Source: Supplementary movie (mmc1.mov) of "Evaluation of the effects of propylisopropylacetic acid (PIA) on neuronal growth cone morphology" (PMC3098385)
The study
The authors culture dorsal root ganglion explants from 1-day-old rats, let them regrow axons, and compare how growth cones (the tips of the axons) behave with mood stabilizers (lithium, valproic acid VPA, carbamazepine CBZ) and with PIA, an isomer of VPA.

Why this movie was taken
To compare living growth cones in untreated and drug-treated cultures. In untreated cultures both small and larger growth cones were recorded. Treatments in the study were 2 mM LiCl, 3 mM VPA, 85 µM CBZ or 1 mM PIA. Images are unlabelled transmitted light (DIC microscope, 20x), greyscale, with no fluorescent marker. The file is a composite of typical growth cones, each recorded at 1 frame per 30 s for up to 15 min. The first and last frames each show a single field with no printed label, clock or scale bar; they look like different clips. Which clip has which treatment, and the clip order, are not known from the caption. Many file frames are repeats.

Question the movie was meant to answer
How do the shape, size, activity and forward movement of growth cones compare over time, within and between untreated and drug-treated cultures?

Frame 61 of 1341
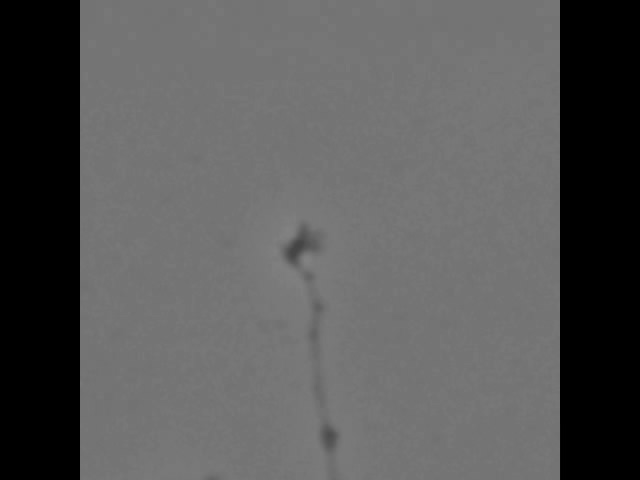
A sensory neuron from a newborn rat dorsal root ganglion is regrowing its axon across the dish, and the growth cone at the tip does the steering. From other work, actin filaments polymerise at a growth cone's edge to push out filopodia and lamellipodia while myosin pulls the actin network rearward. Where adhesions grip the substrate, that flow becomes traction, and microtubules advance from the shaft to consolidate new axon. Lithium and VPA alter growth cone shape in other studies, an effect that added inositol reverses (PMC2717050); the experiment asks whether CBZ and the VPA isomer PIA change spread, activity and advance too.

The title before this clip, "Untreated Growth cone, Contracted", makes this a drug-free cone of the small class. The axon ends in a compact growth cone, only a few shaft-widths across, with a dense body and two or three short, blunt protrusions at its front and side rather than a broad, flat lamella. The shaft bends just behind it, so the tip may recently have turned. Small beads and one larger swelling along the thin axon are probably clustered organelles or cargo in transit, though the swelling could also be a local adhesion or early damage. "Contracted" describes its shape; one frame cannot show whether the cone is advancing, pausing or retracting.

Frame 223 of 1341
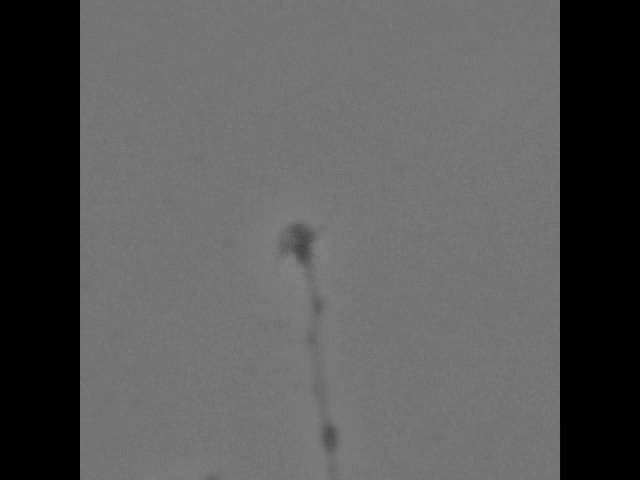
The growth cone is extending a new leading process. Its compact lobes give way to a slender process that pushes forward from one side, carries a small, changeable cone at its tip and reaches several cone-lengths ahead. The dense, triangular former body stays behind almost in place, slipping slightly rearward, with a thin filopodium to its other side. Probably actin-driven protrusion gripped the substrate on one side and microtubules followed, leaving organelles at the old centre. That centre could become a branch point or be absorbed into the shaft.

The compact cone at the end is the clip starting over rather than a collapse: the whole advance plays through twice with the same shapes in the same order, and the shaft beads jump back to their earlier positions each time. The rounder head and the lobed forms are therefore neighbouring early stages of one advance, and a contracted, untreated cone can extend a long way without first spreading.

The large shaft swelling stays put, which weakens my suggestion of cargo in transit and favours a stable varicosity or adhesion.

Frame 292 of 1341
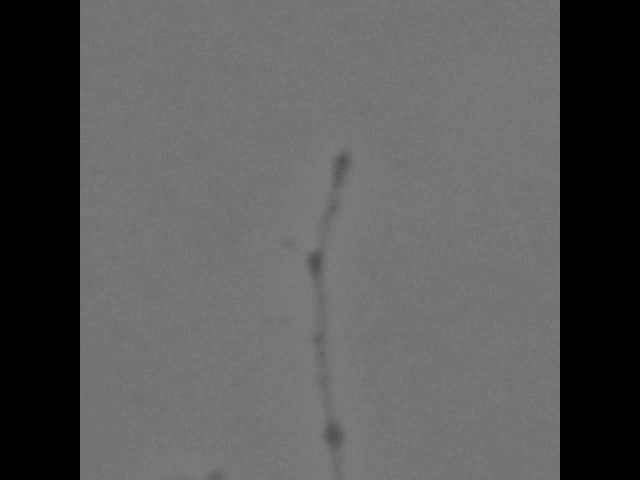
The growth cone splits into two arms, then commits to one. Its compact fan opens into a stout side arm and a thinner arm with a filopodium reaching forward. The stout arm soon shrinks to a stub, later bearing only a thin filopodium, while the thinner arm lengthens and carries a small, spiky cone. Arm thickness therefore did not predict the winner; firmer adhesion or microtubule entry probably did, although neither is visible.

Most of the forward reach comes early. The tip then barely advances, but its pale, thin end becomes denser and thicker, as if cytoplasm and organelles were filling ground a filopodium had already explored. The old body narrows and the side filopodium fades to a remnant. This favours consolidation into shaft over the lasting branch point I considered earlier.

This is the same recording played a third time, so it is not independent evidence of repeated growth.

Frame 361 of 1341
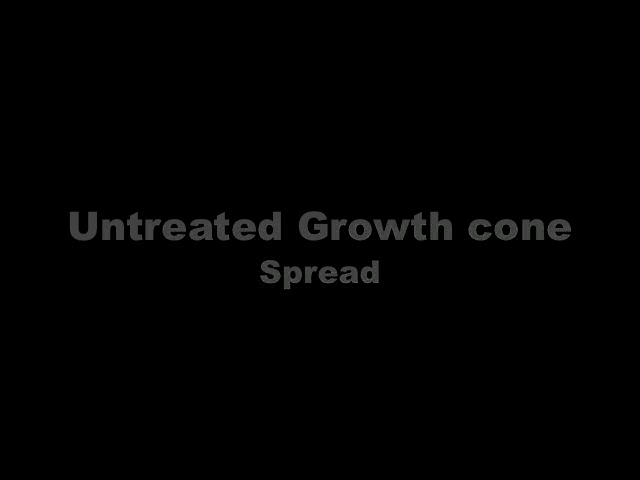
No cell is on view in this interval: a title, "Untreated Growth cone, Spread", replaces the first axon, so nothing can be said about how that axon continued. The next clip is therefore the counterpart of the contracted cone just seen, again without drug.

The pairing matters because untreated sensory neurons evidently form both contracted and spread growth cones, so a broad cone alone is not evidence of a drug effect. In Aplysia neurons, larger cones go with slower neurite growth (PMC4870373), and Wnt makes dorsal root ganglion cones pause and enlarge (PMC4529215), probably as actin-rich lamellae spread over adhesions and microtubules splay or loop in the centre. If that holds here, the spread cone should remodel its edge actively but move forward less than the contracted one; that remains to be seen.

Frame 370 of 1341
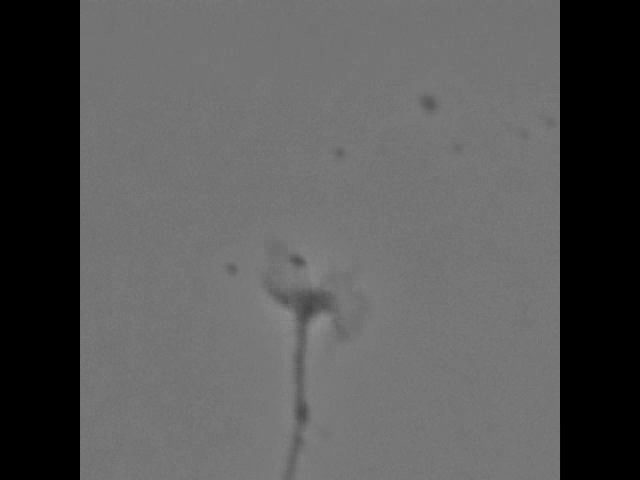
An untreated sensory axon has spread its growth cone sideways instead of narrowing it into one leading process. The shaft ends in a dense bar lying across its axis, and thin, pale veils extend from both ends of that bar, one curving forward and the other curling back beside the shaft. The bar is probably the central domain, where microtubules and organelles arrive and splay apart. The veils are probably actin-rich lamellipodia, thin because they hold few organelles. With protrusion on both sides and little directly ahead, the cone has no obvious dominant direction yet, which fits a pausing or exploring state, though an imminent split into two branches could look similar.

The dark body within the forward veil could be an organelle cluster, a thick ruffle or debris, since similar specks lie free on the dish. The shaft again carries a swelling, so such varicosities occur in untreated axons. This clip has only just begun, so my prediction of slower advance is still untested.

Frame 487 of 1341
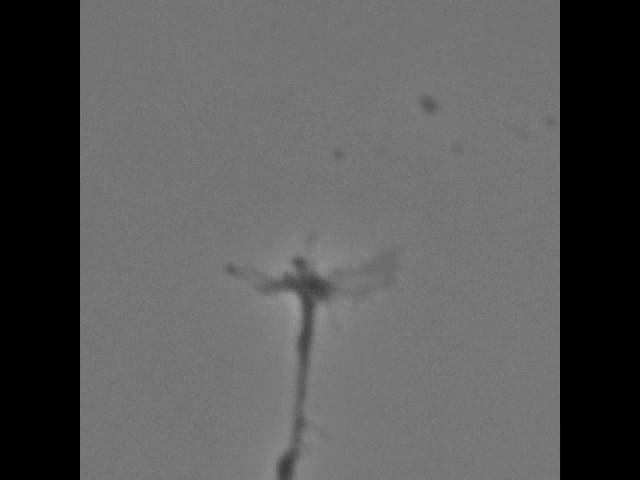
The spread growth cone keeps rebuilding its edge sideways while its centre creeps forward by about two shaft-widths. The clip returns exactly to its opening shape, so it is replaying; the apparent backward steps are successive loops seen at earlier phases. In order, the forward veil folds onto the dark body as a dense lobe, a side arm grows out to a fixed speck, and the opposite, curled veil breaks up and then widens into a thin, ribbed sheet, leaving the cone much broader. Probably actin protrudes on both sides with neither winning, so the two pulls largely cancel. This fits my prediction of an active edge with less advance than the contracted cone's tip, but weakly: this loop is only about a third as long in file frames, and the contracted cone's own dense body did not advance at all.

The shaft swelling moves tipward by about eight shaft-widths, over four times the cone's advance, and a second follows. Unlike the fixed swelling in the first axon, this one is probably a travelling packet of cargo or an actin-rich wave. The dark body ahead stays put as the cone reaches it, so debris is likelier than organelles.

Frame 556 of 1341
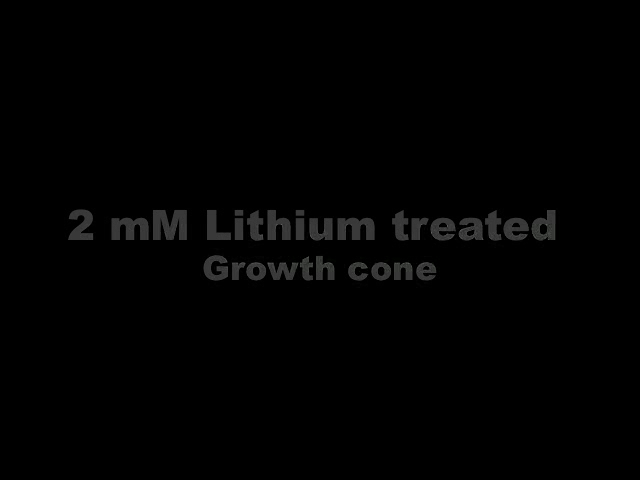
No growth cone is on view in this interval, so the spread untreated axon's later behaviour is unknown. A title, "2 mM Lithium treated Growth cone", shows that the next neuron has been exposed to lithium.

From other work, lithium inhibits inositol monophosphatase, limiting inositol recycling for phosphoinositide signalling, and also inhibits GSK-3, a kinase that regulates microtubule-binding proteins such as MAP1B and CRMP2. Either change could make microtubules loop or splay in the central domain instead of extending straight ahead, and phosphoinositide changes could also alter actin and adhesion. In other sensory neuron studies, added inositol reversed the lithium-induced enlargement, favouring the inositol route there.

I would therefore expect a broad cone with an active edge but little advance. Since the untreated spread cone already looked like that, only greater breadth or a wider, flatter centre would hint at a drug effect, and one selected cone could not establish it.

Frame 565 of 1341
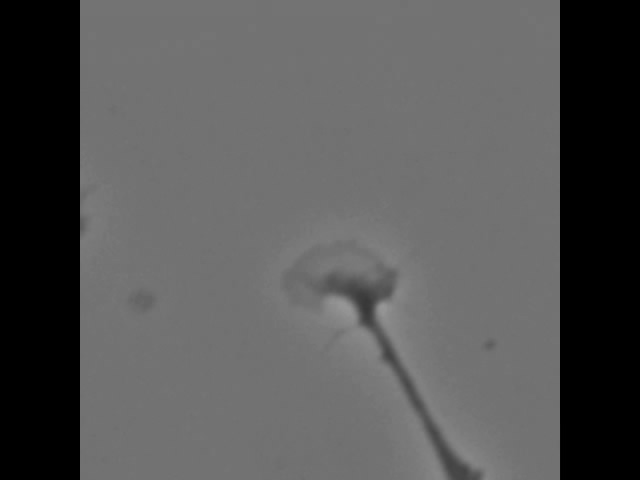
The lithium-treated axon holds its growth cone open as one continuous fan. A thin, almost filopodium-free lamella arcs across the whole front, whereas the untreated spread cone had separate side veils and little directly ahead. The lamella is probably a sheet of branched actin, and its slightly denser rim could be a ruffle or a thickened edge. The shaft flares into a dense crescent at the fan's base, probably the central domain, where arriving microtubules and organelles spread sideways. The thin lamella reaches farther on one side, so the cone may be biased that way.

A fine filament beside the neck could be a filopodium or a retraction fibre left as the cone moved on. The straight, taut-looking shaft fits traction by the cone.

This breadth fits my expectation for lithium, but the flat, organelle-rich centre is not unusually wide, and one selected cone cannot show a drug effect. The clip has only begun, so edge activity and advance remain untested.

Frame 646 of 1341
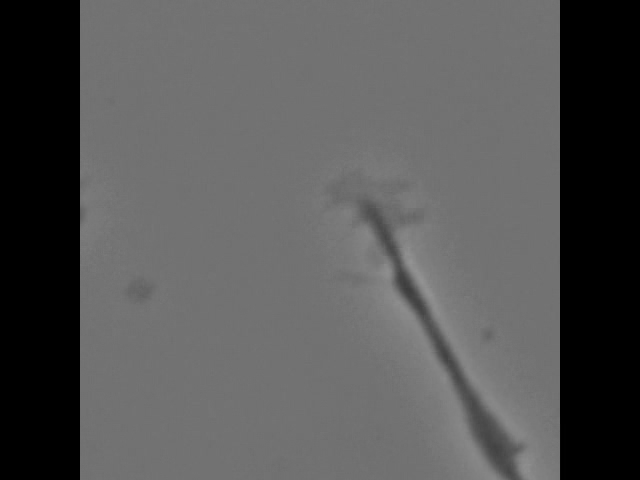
The lithium-treated growth cone advances while it is broad, then loses its fan and nearly stalls. This contradicts my expectation that a broad cone under lithium would gain little ground. The smooth lamella first moves forward as a continuous sheet, then breaks into separate lobes and finger-like protrusions. These gather into a narrower, dense cone that pushes a little farther before its edge thins to a faint veil with a few side processes and falls slightly back.

Actin in the sheet was probably reorganised or lost unevenly between adhesions, leaving bundles as fingers. As the cone narrowed, microtubules and organelles probably bundled behind it: shaft now occupies ground the fan's base had covered, which fits consolidation. A fine filament stays fixed beside the new shaft as the tip passes, probably a remnant of old edge adhesion.

The large shaft swelling moves tipward by about six shaft-widths, nearly keeping pace with the cone, then slides back by about half as the tip slips. In chick sensory axons the distal axon moves forward in bulk with its growth cone and can retract in bulk (PMC5544698), so the swelling probably rides with the axon, though transport within it could contribute. Lithium may contribute to this remodelling, but one cone cannot show it.

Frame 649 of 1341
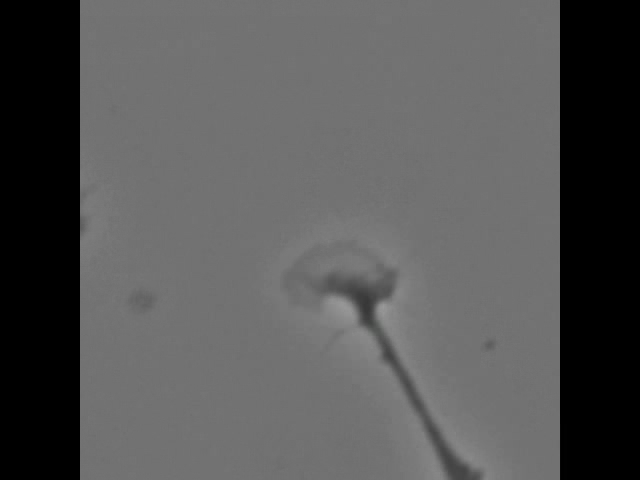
The lithium-treated neuron has not regrown its fan: the clip has started over. The thinned tip gives way abruptly to the opening fan, with the shaft, its swelling and the filament beside the early neck all back in their starting places, so this is neither collapse nor recovery.

Set against the fixed specks, the two ends of the clip show that the cone's dense centre gained slightly more than the fan's original depth. It veered toward the shorter, denser side of the fan, correcting my guess that the wider lamella marked its bias. Firmer adhesion or microtubule entry there probably steered it.

The shaft swung sideways by several of its own widths yet stayed nearly straight, as expected if it is under tension and weakly attached along its length. The large swelling swung with it, but also ended two to three shaft-widths nearer the tip along the axon's axis, less than half of the cone's gain because part of its movement had been lost when the tip slipped. This replay adds no further evidence about lithium.

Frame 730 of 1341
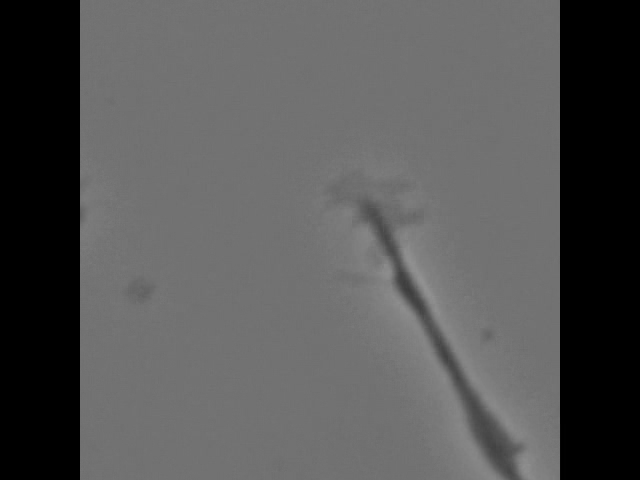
The lithium-treated growth cone goes through the same advance as before; this is the replay reaching its end. It adds detail but no new evidence about the drug. About half of the dense centre's gain comes early, while a lamella still spans much of the front. Advance slows as finger-like protrusions replace that sheet, picks up again as the cone narrows, then ends with the edge fading and the tip falling slightly back. The tip probably lost its grip, or protrusion weakened, so tension in the shaft briefly won; thinning or lifting of the edge could also make it fade.

The filament beside the late shaft is not the one beside the opening neck. It lies farther forward, where the fan's base once stood, which fits an adhesion remnant left as that region narrowed into shaft. The large swelling moves tipward along the axon while the cone gains ground and slides back while the tip slips. That shared reversal favours recoil of the whole distal axon over simple fading of the edge, and over cargo transported independently of the cone.

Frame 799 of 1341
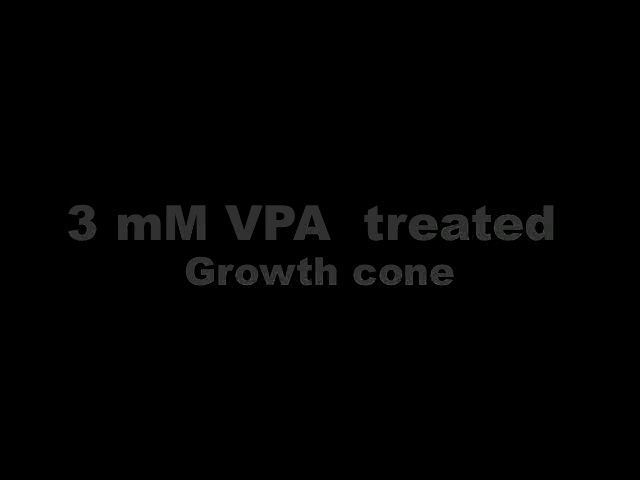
No growth cone is on view in this interval, so whether the lithium-treated tip recovered its grip after slipping back is unknown. A title, "3 mM VPA treated Growth cone", shows that the next neuron has been exposed to valproate.

VPA differs chemically from lithium, but in other sensory neuron studies it also enlarged growth cones, and added inositol reversed this. Both drugs may therefore converge on inositol depletion: lithium blocks inositol recycling, whereas VPA has been linked to reduced inositol synthesis. Less phosphoinositide signalling could alter actin turnover, adhesion and microtubule behaviour. VPA also inhibits histone deacetylases, so changed gene expression could contribute; its effect on GSK-3 is disputed.

If the pathway is shared, this neuron should spread a broad cone, perhaps a continuous fan like the lithium example. I make no prediction of slow advance, because that lithium cone gained ground while broad. Resemblance alone would not identify the pathway.

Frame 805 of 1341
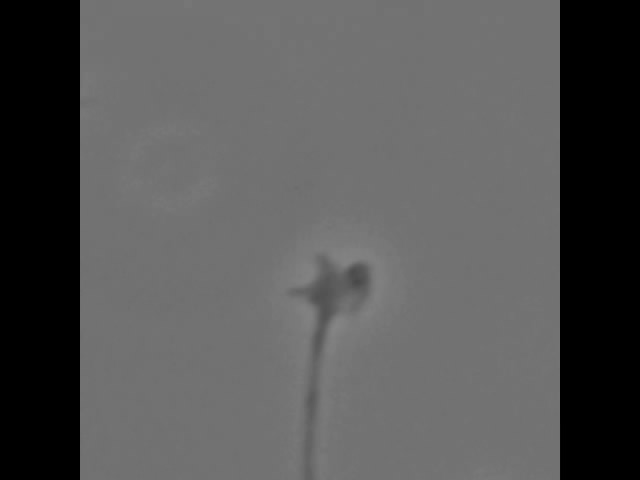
The VPA-treated axon carries a lopsided growth cone with different kinds of protrusion on its two sides. Two short, tapering spikes, one forward and one sideways, leave one flank of the dense centre and are probably supported by bundled actin. The other flank bears a rounded lobe, paler inside with a dense outer rim and a dark spot. The lobe is probably a lamella whose edge has ruffled or folded up, making it thicker there, although an organelle cluster or attached debris could also account for the spot.

The cone is several shaft-widths across but has no continuous lamella over its front, so it does not match the lithium-like fan I suggested for a shared pathway. It may be between spreading phases, since the lithium cone also lost its fan with time. The clip has only just begun, so neither advance nor edge activity can be judged, and this single shape neither supports nor excludes inositol depletion.

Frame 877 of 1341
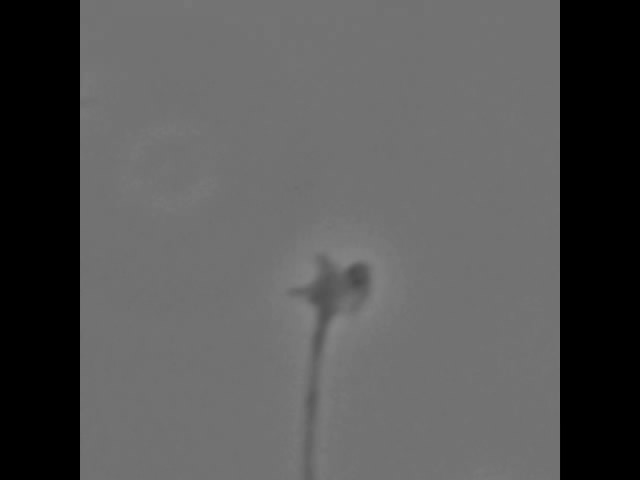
The VPA-treated growth cone advances by steering toward the flank that carries its lamella, then reaches farthest as a narrow tip. The rounded lobe first unfurls into a thin, broad sheet while the dense centre barely moves. Its rim then folds into dense ridges, and the centre follows into the sheet, probably as traction pulls and microtubules enter. The spike at the opposite side shortens to a stub. Later, a veil opens on that side farther forward and becomes a thin process, and at the very end the front draws out into a long, pale wedge well ahead of the spiky cone. The centre gains several shaft-widths, and the shaft tilts but stays nearly straight, as expected under tension.

The dark spot disperses as the lobe opens, so it was probably a ruffle rather than debris or a fixed organelle cluster. This cone's centre, like the lithium one's, moves while a lamella is present, but here the lamella is one-sided and repeatedly folds; one cell each cannot show a shared mechanism.

The final return to the opening shape is a replay, not a retraction.

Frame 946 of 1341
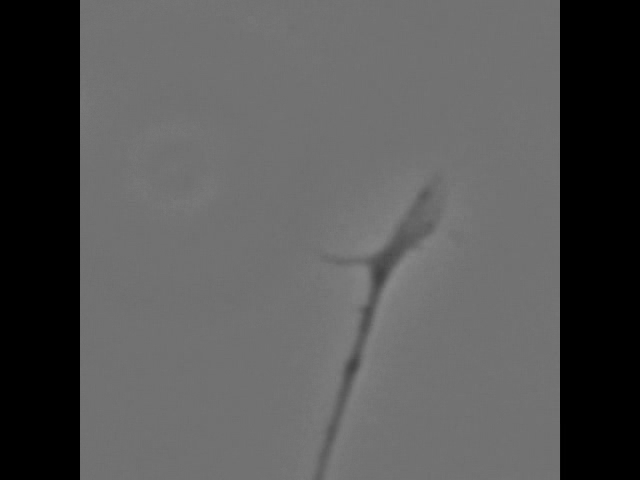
The VPA-treated growth cone goes through the same recorded advance again, so this is no second VPA cell, but it shows that most of the tip's late gain comes as the cone narrows. The lamella first opens and folds on one flank. The dense centre then follows, moving more sideways than forward and swinging the shaft with it. Once the centre has nearly settled, the curled front lamella gives way to a long, tapered wedge ending in a spike. Actin protrusion was probably focused on one axis, perhaps with microtubules entering behind it. The centre thus travels while the cone is broad, whereas the tip reaches farthest while it is narrow.

On the opposite flank, the later veil becomes a straight side process, so the fork could resolve into one axon or a branch. A small nub on the shaft behind it is probably a remnant of the original spike. A dense shaft swelling stands out at the end, but whether it travelled is unclear.

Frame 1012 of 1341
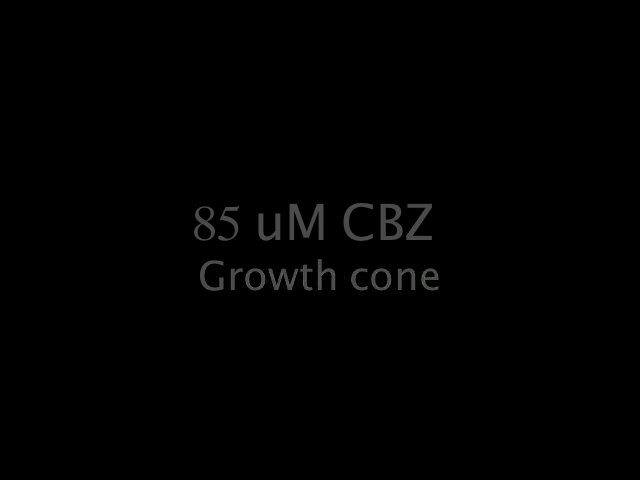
No growth cone is on view in this interval, so whether the VPA-treated neuron kept its side process as a branch or withdrew it is unknown. A title, "85 uM CBZ Growth cone", shows that the next neuron has been exposed to carbamazepine.

Carbamazepine is chemically unrelated to lithium and VPA, and is best known for blocking voltage-gated sodium channels during repeated firing. In other sensory neuron studies it also enlarged growth cones, and added inositol reversed this, so the three drugs may meet at inositol depletion. Carbamazepine is not generally considered a direct GSK-3 inhibitor, which makes it a useful comparison with lithium. Sodium channel block could instead act by reducing firing and calcium entry, which influences actin and adhesion, if these cultured neurons fire at all.

A shared pathway predicts a broad cone with a substantial lamella. However, the untreated, lithium and VPA cones all changed breadth within their clips, so duration of spreading would tell more than a single shape.

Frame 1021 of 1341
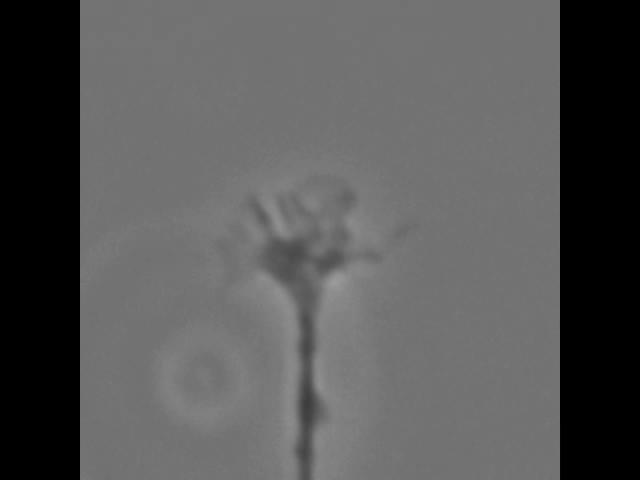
The carbamazepine-treated axon has spread a hand-like growth cone that combines a thin lamella with ribs and side processes. The shaft flares into a dense wedge with two unequal lobes, probably a central domain where microtubules and organelles are splitting toward both flanks. From the larger lobe, several straight ribs fan forward, probably actin bundles or folds in the sheet. Ahead of the gap and the smaller lobe, a pale, rounded lamella ends in a thin, denser rim, perhaps a ruffle. The smaller lobe also sends out a side process, and a faint segment beyond it could be its out-of-focus tip or a separate fragment.

The breadth and lamella fit the shared-pathway prediction, but the ribbed, divided cone resembles neither the smooth lithium fan nor the lopsided VPA cone, and untreated cones spread too. The shaft bulges on one side, possibly a varicosity or a small lateral protrusion. The clip has only begun, so advance and duration of spreading remain untested.

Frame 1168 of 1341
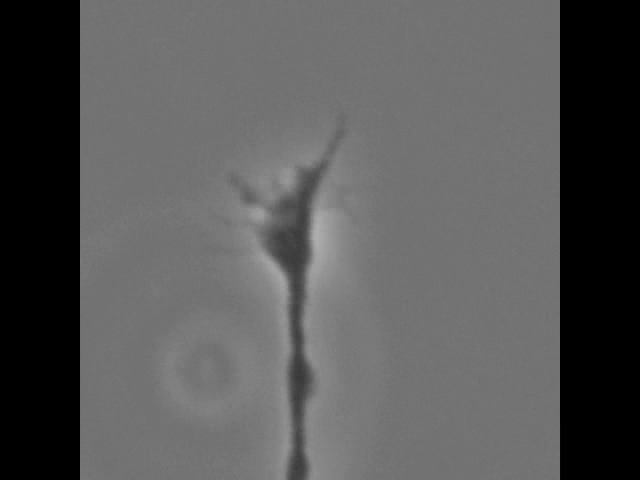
The carbamazepine-treated growth cone trades its broad hand for a narrow, spiky tip, and its base gains only a little ground. Its front lamella first thickens and folds, then gathers on one side as the dense centre moves forward. The smaller lobe shrinks to a knot and is absorbed, so the split toward both flanks that I suggested does not hold. A thin, scalloped veil opens on the opposite flank but is lost later, leaving fine threads, probably retraction fibres at old adhesions. The late cone is dense and triangular, with a shorter process beside one long spike that reaches well past the earlier lamella. Its base ends about one shaft-width ahead of its start, having slipped back about as far from its furthest position, so tension probably outweighed grip for a time.

Spreading therefore did not last here either, giving no clear sign of a carbamazepine effect. The shaft swelling creeps tipward by roughly two shaft-widths, about twice the base's net gain, and does not fall back with the base. That favours slow transport, or shaft drawn up behind the cone, over simple forward movement of the whole axon. The mid-interval return to the opening hand is a replay.

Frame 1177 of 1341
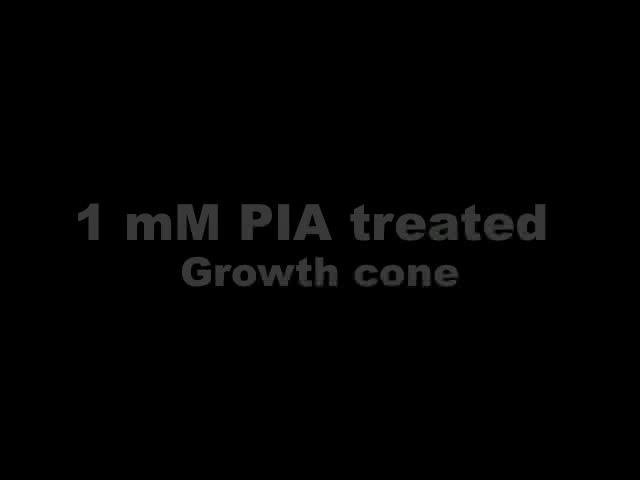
No growth cone is on view at the title, "1 mM PIA treated Growth cone", so whether the carbamazepine-treated cone re-spread or kept advancing on its long spike is unknown. The next neuron has been exposed to PIA, an isomer of VPA with one branched side chain.

From other work, PIA spreads sensory growth cones more effectively than VPA, and this was linked to inositol depletion rather than Wnt/β-catenin signalling, which VPA can activate by inhibiting histone deacetylases. That would fit the lower dose here, although the card does not say why 1 mM was chosen. PIA is therefore a useful comparison: if the inositol route drives spreading, this cone should be broad without needing VPA's effects on gene expression.

Breadth alone would still be weak evidence, because every drug-treated cone here later narrowed and an untreated cone also spread. A wide lamella that persists throughout the clip would be more suggestive, though still from one selected cell.

